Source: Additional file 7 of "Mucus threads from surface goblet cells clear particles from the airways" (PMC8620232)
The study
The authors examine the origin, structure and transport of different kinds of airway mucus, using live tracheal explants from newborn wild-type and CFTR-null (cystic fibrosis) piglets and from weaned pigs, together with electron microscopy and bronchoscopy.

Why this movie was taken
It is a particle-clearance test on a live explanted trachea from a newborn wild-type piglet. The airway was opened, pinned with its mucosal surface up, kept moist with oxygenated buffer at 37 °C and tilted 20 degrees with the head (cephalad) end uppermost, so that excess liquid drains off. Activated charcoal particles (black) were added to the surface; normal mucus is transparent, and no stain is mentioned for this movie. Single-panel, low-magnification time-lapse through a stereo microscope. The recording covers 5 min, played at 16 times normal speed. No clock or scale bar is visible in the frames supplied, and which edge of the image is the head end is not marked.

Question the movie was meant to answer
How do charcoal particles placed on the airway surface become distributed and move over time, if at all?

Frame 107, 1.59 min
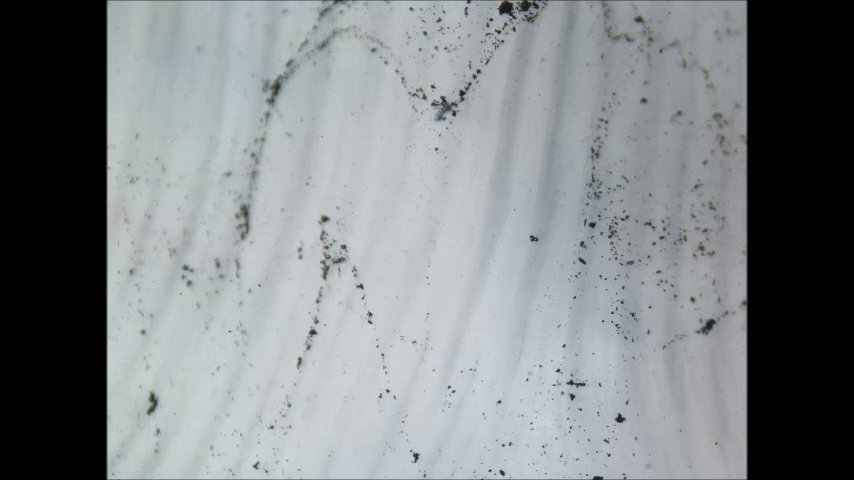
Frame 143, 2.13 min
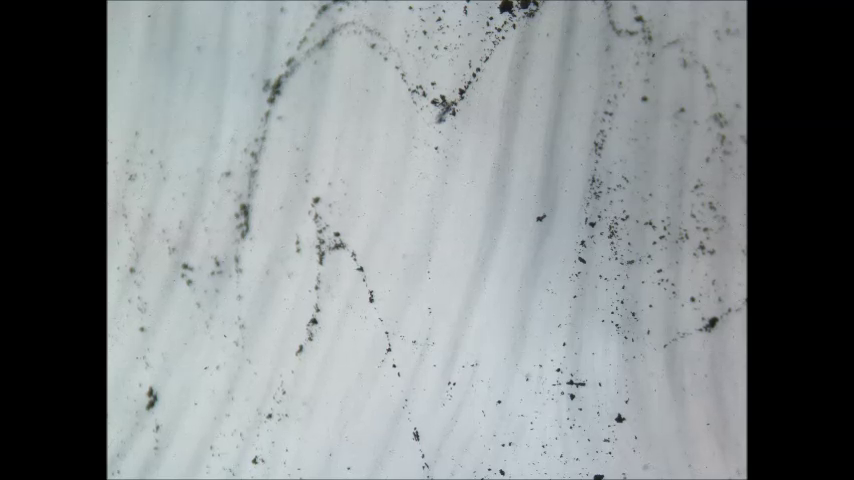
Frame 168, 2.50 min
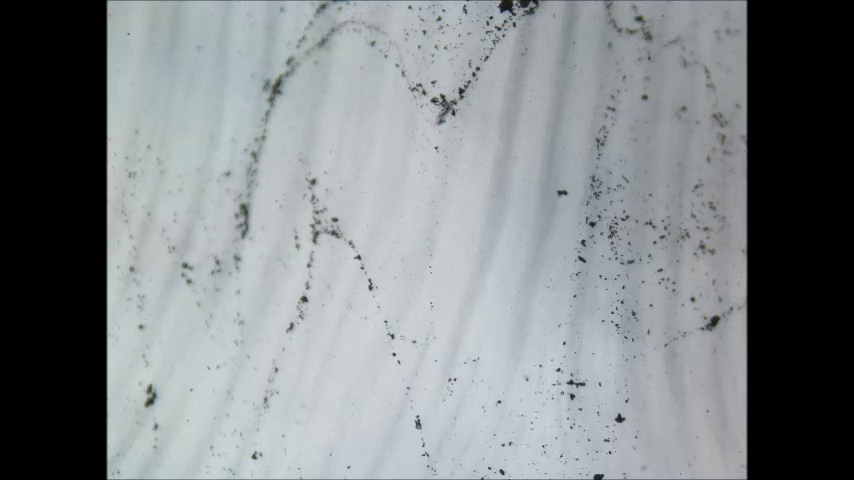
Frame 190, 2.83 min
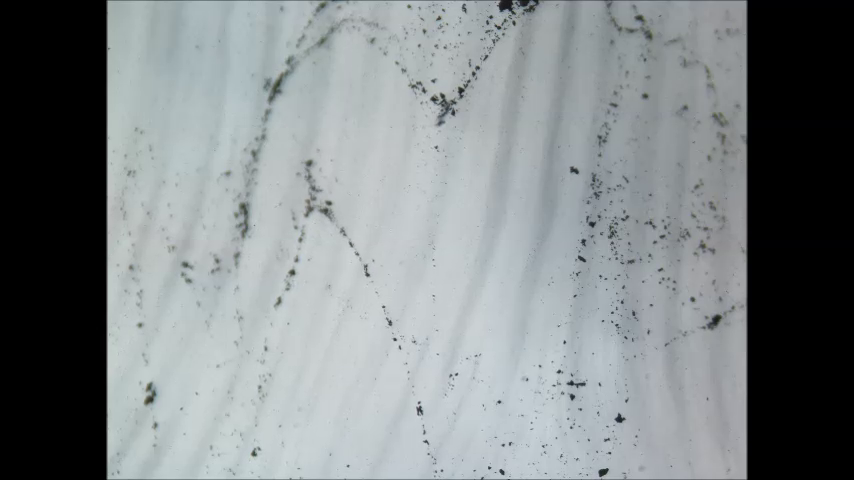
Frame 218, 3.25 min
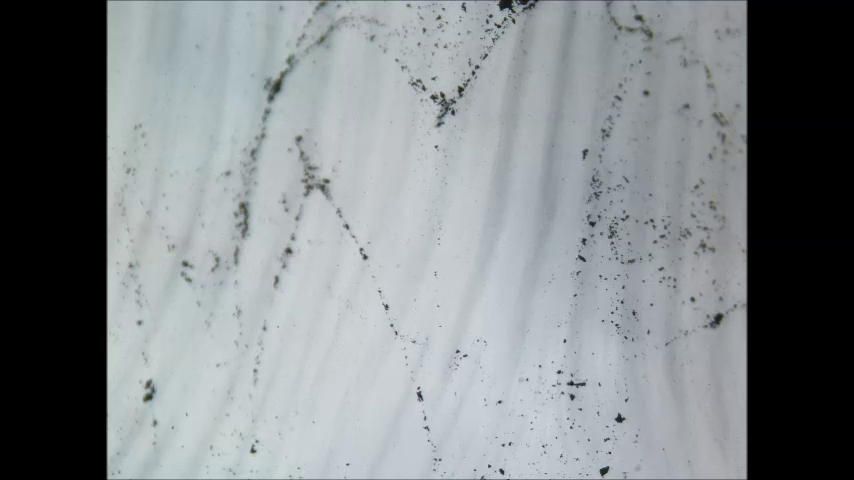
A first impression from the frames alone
Separate clumps slow and speed up in roughly the same windows, hinting at field-wide modulation of drive or coupling. Seen in frames, compared by eye: the loose pair beside the outer limb advances from the start to about 1.1 min, creeps at roughly a third of that pace from about 1.3 to 2.4 min, then restarts clearly at about 2.5 min. The V apex is slower in the same middle window and faster from about 2.5 to 3.2 min. The central aggregate slows to about half from about 1.1 to 1.7 min, recovering somewhat earlier than the pair. The pair later veers away from the V, so it is probably not bound to it. The notes explain each case locally, by adhesion, load or local cilia. Similar timing in unlinked loads also allows a shared cause: changing ciliary activity, changing liquid depth that alters mucus-cilia contact, or an unseen continuous mucus sheet joining them. Shared timing across three objects could still be chance.

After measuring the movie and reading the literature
Mucus clumps share pauses locally, not field-wide
Charcoal clumps on a piglet windpipe do slow and restart, but the shared pause is seen in 20 of 23 specks travelling within about half a millimetre of one mucus assembly and in only 18 of 198 specks more than about 1.2 millimetres away.

The question was whether separate charcoal clumps on a piglet trachea slow and restart together because something changes across the whole field. Ciliary beat and liquid depth were not recorded, so the cause cannot be tested; only the timing can.

The pauses are real in all three named objects. The loose pair left of the inverted V fell from 99 px/min to 9-26, then restarted at 2.5 'min'. The V junction fell from 115 to 22 and rose to 77. The central aggregate fell from 116 to 22 and recovered earlier. Fixed grains hardly moved.

They are not the behaviour of the field. Of 247 specks, 45 dipped and restarted and 17 did the opposite. The dip is concentrated at the V: 20 of 23 specks within 60 px (0.6 mm), but 18 of 198 beyond 120 px. Correlation with the V is about 0.87 close by and -0.05 to 0.19 at 120-300 px, however trends are removed. This largely meets the first reader's own refutation test.

The left pair stays 0.25-0.45 mm from the V junction throughout, so the simplest reading is one assembly, unevenly marked, held and released. That join is inferred: timing alone is not decisive, since up to 19 of about 180 distant tracks match the V as well in the same windows. At one spot, passage was slow and later fast, which disfavours a fixed bad patch as the only cause.

Some results point the other way. The central aggregate matches the V unusually well in the chosen window (r=0.64-0.79; 1-13 of about 180 distant tracks do as well), though less over the whole film and not afterwards. In the centre-right region 21 of 26 tracks also sped up, without an earlier dip. Small residual correlation remains at 1.2-2.5 mm. A weak longer-range coupling is therefore not excluded. A general slowing, in 72% of tracks, is of unknown cause.

Three other movies show the same fall-off with distance, weakly in file 1. The far correlation in file 4 goes with whole-image drift of about 25 px.

The source group already describes intermittent, uneven, attachment-limited transport, and a model reproduces velocity fluctuations from breakable adhesion. Only the distance dependence is added here, and it is expected.

Fig 5A's 1, 2 and 3 min panels match frames near 112, 224 and 336, so the file appears to span 3 minutes rather than the captioned 5.

Limits: one trachea, one event, neighbouring specks not independent.

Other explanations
1. Field-wide change in ciliary drive or liquid depth causing the dip-and-restart: about 0.05. Against: 45 of 247 follow it, 17 do the opposite, distant tracks are uncorrelated with the V. For: the centre-right restart and the central match.
2. Slow field-wide decline: about 0.5. 72% of tracks were slower in the mid window (median x0.72), and raw all-pairs correlation exceeds its null to 250 px. Drainage, accumulation or merging could each give it. It does not explain a restart.
3. Weak sheet or flow coupling over 1-2.5 mm: about 0.15. For: linear residual 0.06-0.10 at 120-250 px, above null; over the whole film 0.07 survives quadratic detrending; central leads the V by 0.1-0.2 'min' (r about 0.78). Against: with quadratic detrending in the finding's window only -0.01 and 0.03 remain; one object picked afterwards.
4. Fixed patches of weak cilia or adhesion as sole cause: about 0.1. Space bins explain more speed variance than time bins in the V region (adjusted R2 0.65 vs 0.05), which favours this rival, but few objects visit each bin. Same-place speeds change several-fold.
5. Drift or duplicate-frame artefact: about 0.02 in this movie.

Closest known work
PMC5596833 (nearest; passages opened): stained bundles on pig trachea move 'with varying speed and intermittently', with very variable velocity at five points on a bundle, attributed to transient MUC5AC attachment. Same: stop-go transport, similar preparation. Left as new: only the distance dependence of shared timing between charcoal specks, an expected result if mucus is joined.
PMC10661087 (passages opened): breakable goblet-cell adhesion gives strong velocity fluctuations in a model; single strands, no cross-object timing.
PMC9060506 (passages opened): CF pig microdisks recoil, sometimes into more than one bronchus at once, read as joined strands; differs in genotype, direction and scale.
PMC13345036 (passages opened): particle size and motion; no speed correlation seen in those passages.
PMC5799192: abstract opening seen in search; text look-up had no match. A lead only.

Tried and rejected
Blob linking gave some diagonal mislinks; replaced by template tracking. The right-hand pair was first taken for the 'loose pair'; the montage and speeds fit the left pair, and both are reported. Seed finding in movie 1 first failed (10 frames kept); rerun. Late cohort ratios contained missing values and are not used. The earlier reading that the central match is simply chance was weakened after a check. The circular-shift test (5%) is weak because speeds are smooth and the record short.

